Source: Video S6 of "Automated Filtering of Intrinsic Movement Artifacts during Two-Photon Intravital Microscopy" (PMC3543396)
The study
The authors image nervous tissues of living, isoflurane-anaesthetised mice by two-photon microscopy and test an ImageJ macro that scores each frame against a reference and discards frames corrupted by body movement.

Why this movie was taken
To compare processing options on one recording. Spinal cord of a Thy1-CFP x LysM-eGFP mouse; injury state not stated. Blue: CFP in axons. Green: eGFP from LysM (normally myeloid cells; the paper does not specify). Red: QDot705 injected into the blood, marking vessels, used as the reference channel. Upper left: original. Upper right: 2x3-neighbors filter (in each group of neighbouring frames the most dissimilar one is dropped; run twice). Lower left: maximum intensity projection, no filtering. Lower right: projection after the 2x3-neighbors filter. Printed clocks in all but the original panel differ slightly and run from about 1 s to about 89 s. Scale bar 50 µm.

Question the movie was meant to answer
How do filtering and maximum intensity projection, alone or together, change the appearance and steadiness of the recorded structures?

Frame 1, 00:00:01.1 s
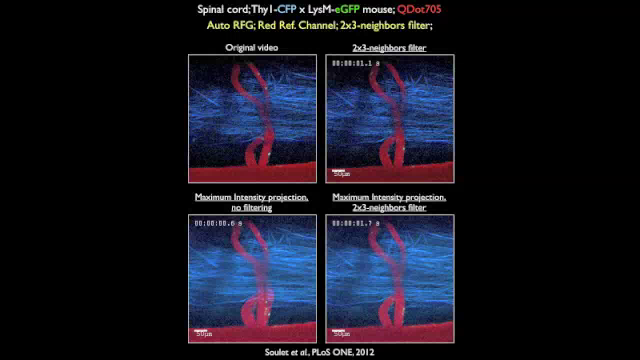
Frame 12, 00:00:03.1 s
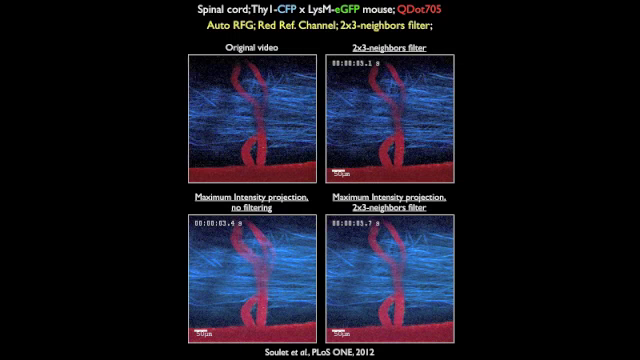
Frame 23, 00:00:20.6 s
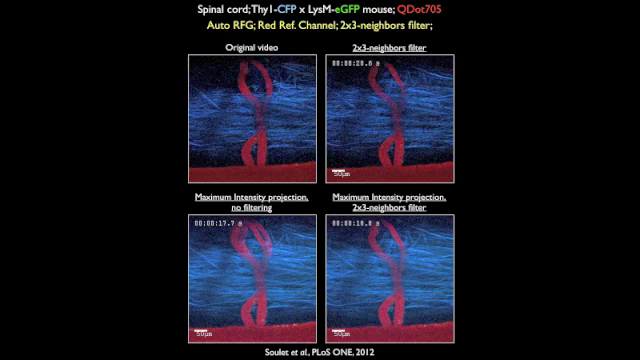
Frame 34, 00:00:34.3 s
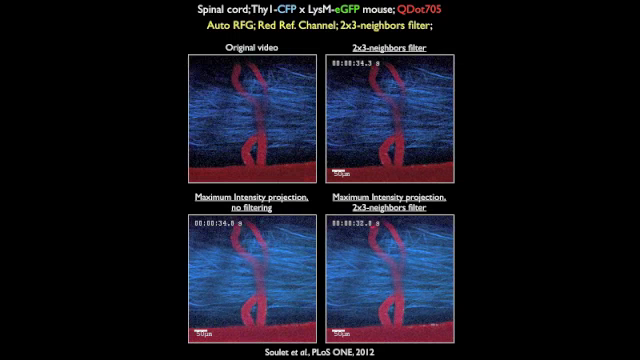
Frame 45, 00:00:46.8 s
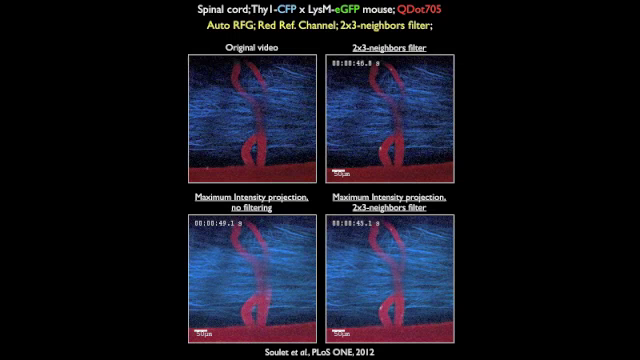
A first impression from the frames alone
The cord drifts one way in depth, and the pushes seem to move it back the other way. Seen: the fibre pattern changes gradually, CFP signal extends closer to the large vessel in late views than early ones, the lower end of the straight far branch fades, and the large vessel's QDot705 signal falls by about 30% while the near loop stays comparatively bright. During pushes the trend briefly reverses: the large vessel brightens near 26 s, the dark strip beside the loop looks wider in frames 28, 44 and 49, far axons vanish at 20.6 s, and the opening oblique fibre returns near 71 s. Inference: the white matter surface is convex, so a wider axon area suggests the focal plane is sinking deeper into tissue (the cord rising, or the objective or stage drifting). Each push would then drop the tissue back. The uneven dimming argues against dye clearance or bleaching alone. A slowly rising cord could reflect swelling, blood volume or changing muscle tone, but stage drift is equally possible. The neighbour filter cannot remove this drift because it only rejects frames unlike their neighbours.

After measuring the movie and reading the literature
Cord view sinks deeper; jolts pull it back
In one 85-second recording of a mouse spinal cord the view creeps to a different, probably deeper, level, and in 9 of 12 brief jolts the displaced parts of the image look more like earlier moments; the movie cannot say whether the tissue or the instrument drifted.

What cannot be tested comes first. There is no z-stack, fixed bead or breathing trace, so absolute depth, tissue against instrument, and the cause of the pushes stay open. Everything below is one recording.

The plane does not stay put. Fibre pattern decorrelates steadily (0.92 to 0.50 against the first block) while fibres move sideways by under 0.7 px. The CFP band widens on both edges, by 7-8 px (26-32 µm) toward the large vessel. The mid crossing vessel fades to 39% yet its dark stripe in CFP persists, as expected if the vessel lies above a sinking plane. That sign is inferred.

Brief pushes tend to undo this. Of 12 hand-picked push frames, 9 contain visibly displaced row-bands, and all 14 such bands match earlier planes than their neighbours do, against 14 of 22 undisplaced bands. The large vessel brightens in 6 of 12, and the lower band edge retreats clearly on both sides in 5 of 12.

Several results speak against a clean reversal. In frames 23 and 31 the undisplaced lower edge moves slightly the other way, and the near loop responds inconsistently. Frames 23 and 74 match poorly, and 28 and 49 match near the earliest planes, which could reflect sharper early images. An automatic detector supports the low band (4/4, controls 4/11) and weakly the mid band (3/3, controls 6/11), but not the top (4/5, controls 9/11). In S7 two of three bands agree (10/11, 10/10, 2/8); in S4 corrupted bands favour later planes (3 of 30 earlier). The relation is likely here and is not a general rule.

The dimming is mixed evidence. It is graded left to right in both colours; pushes 20 and 28 brighten evenly but 44 and 69 are graded too, so tilt or right-sided optical loss contributes. The near loop loses 22%. Bleaching or clearance alone fails, since pushes restore signal and one far limb brightens. Frames 1-8 are one frozen, probably pushed, image.

The authors' Users Guide describes z-axis drift and manual refocusing and recommends the neighbour filter there; no direction is given and S6 is not named. Axial breathing motion of about 32 µm was measured in rat cord (PMC3101223). What remains new is only the tendency of pushes to return earlier planes, after a small search.

Verdict: drift confirmed, deeper sign probable, opposite pushes likely, living cause unknown. The lasting point is modest: late and early frames of the filtered panels show different depths.

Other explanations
1. Dye clearance or bleaching alone, 3%. Against: one far limb brightens (x1.14), left CFP does not fall (x1.02), pushes restore up to 28-29% of large-vessel signal, and texture changes.
2. Right-sided optical loss (immersion fluid, bubble, blood) or tilt: 45% as a contributor to dimming, below 5% as the whole. For: left-right gradient in both channels. Against: it does not move CFP edges on both sides or change texture.
3. XY drift, 2%: chained fibre registration below 0.7 px.
4. Pushes go to another plane and match early frames only because those are sharper, 20-25%. For: S4 runs the other way; automatic top band equals controls; frames 23 and 74 match poorly, and frames 28 and 49 match near the earliest planes rather than an intermediate one. Against: undisplaced rows show little lag; frames 44, 54 and 62 match best at intermediate times; edge retreat and vessel brightening coincide in frames 20, 28, 44, 49.
5. Pushes ratchet the tissue and cause the drift, 10%: edge change across nine pushes -0.2 to 1.8 px against 0.7 expected, no consistent step.
6. Cord swelling, blood volume or muscle tone: not testable, 20-25%.

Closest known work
Nearest opened besides the source: PMC3101223 (Laffray 2011, passages read): rat cord, breathing-driven axial movement, objective travel 32±6 µm (5-95%), cells appearing and disappearing cyclically. Same: breathing-scale axial motion in cord. Differs: the passages read give no slow drift or its direction relative to pushes.
PMC3543396 (source, opened): z drift and breathing z artefacts in general; no direction or comparison.
PMC3468146 (passages read) and PMC5387098 (passages read): breathing artefacts in mouse cord; no drift found.
PMC7318612 and PMC10245895 (listings only, not opened): z-motion estimation from a reference volume; motion correction in awake cord imaging.
Left as new: only that, in this movie, pushes tend to return earlier planes.

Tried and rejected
Dimming as proof of depth: weakened, because it is graded left to right in both channels. Raw nearest-match lag: biased near the movie's ends, so compared with neighbouring frames. Phase-correlation registration failed on a software argument, replaced by cross-correlation. Ratcheting by pushes: no consistent step. Generality: S4 goes the other way and S7's bottom third does not follow. Red-channel chained registration gave up to 2 px for the far vessels, whose outline changes as they leave the plane, so it was not used as tissue shift.

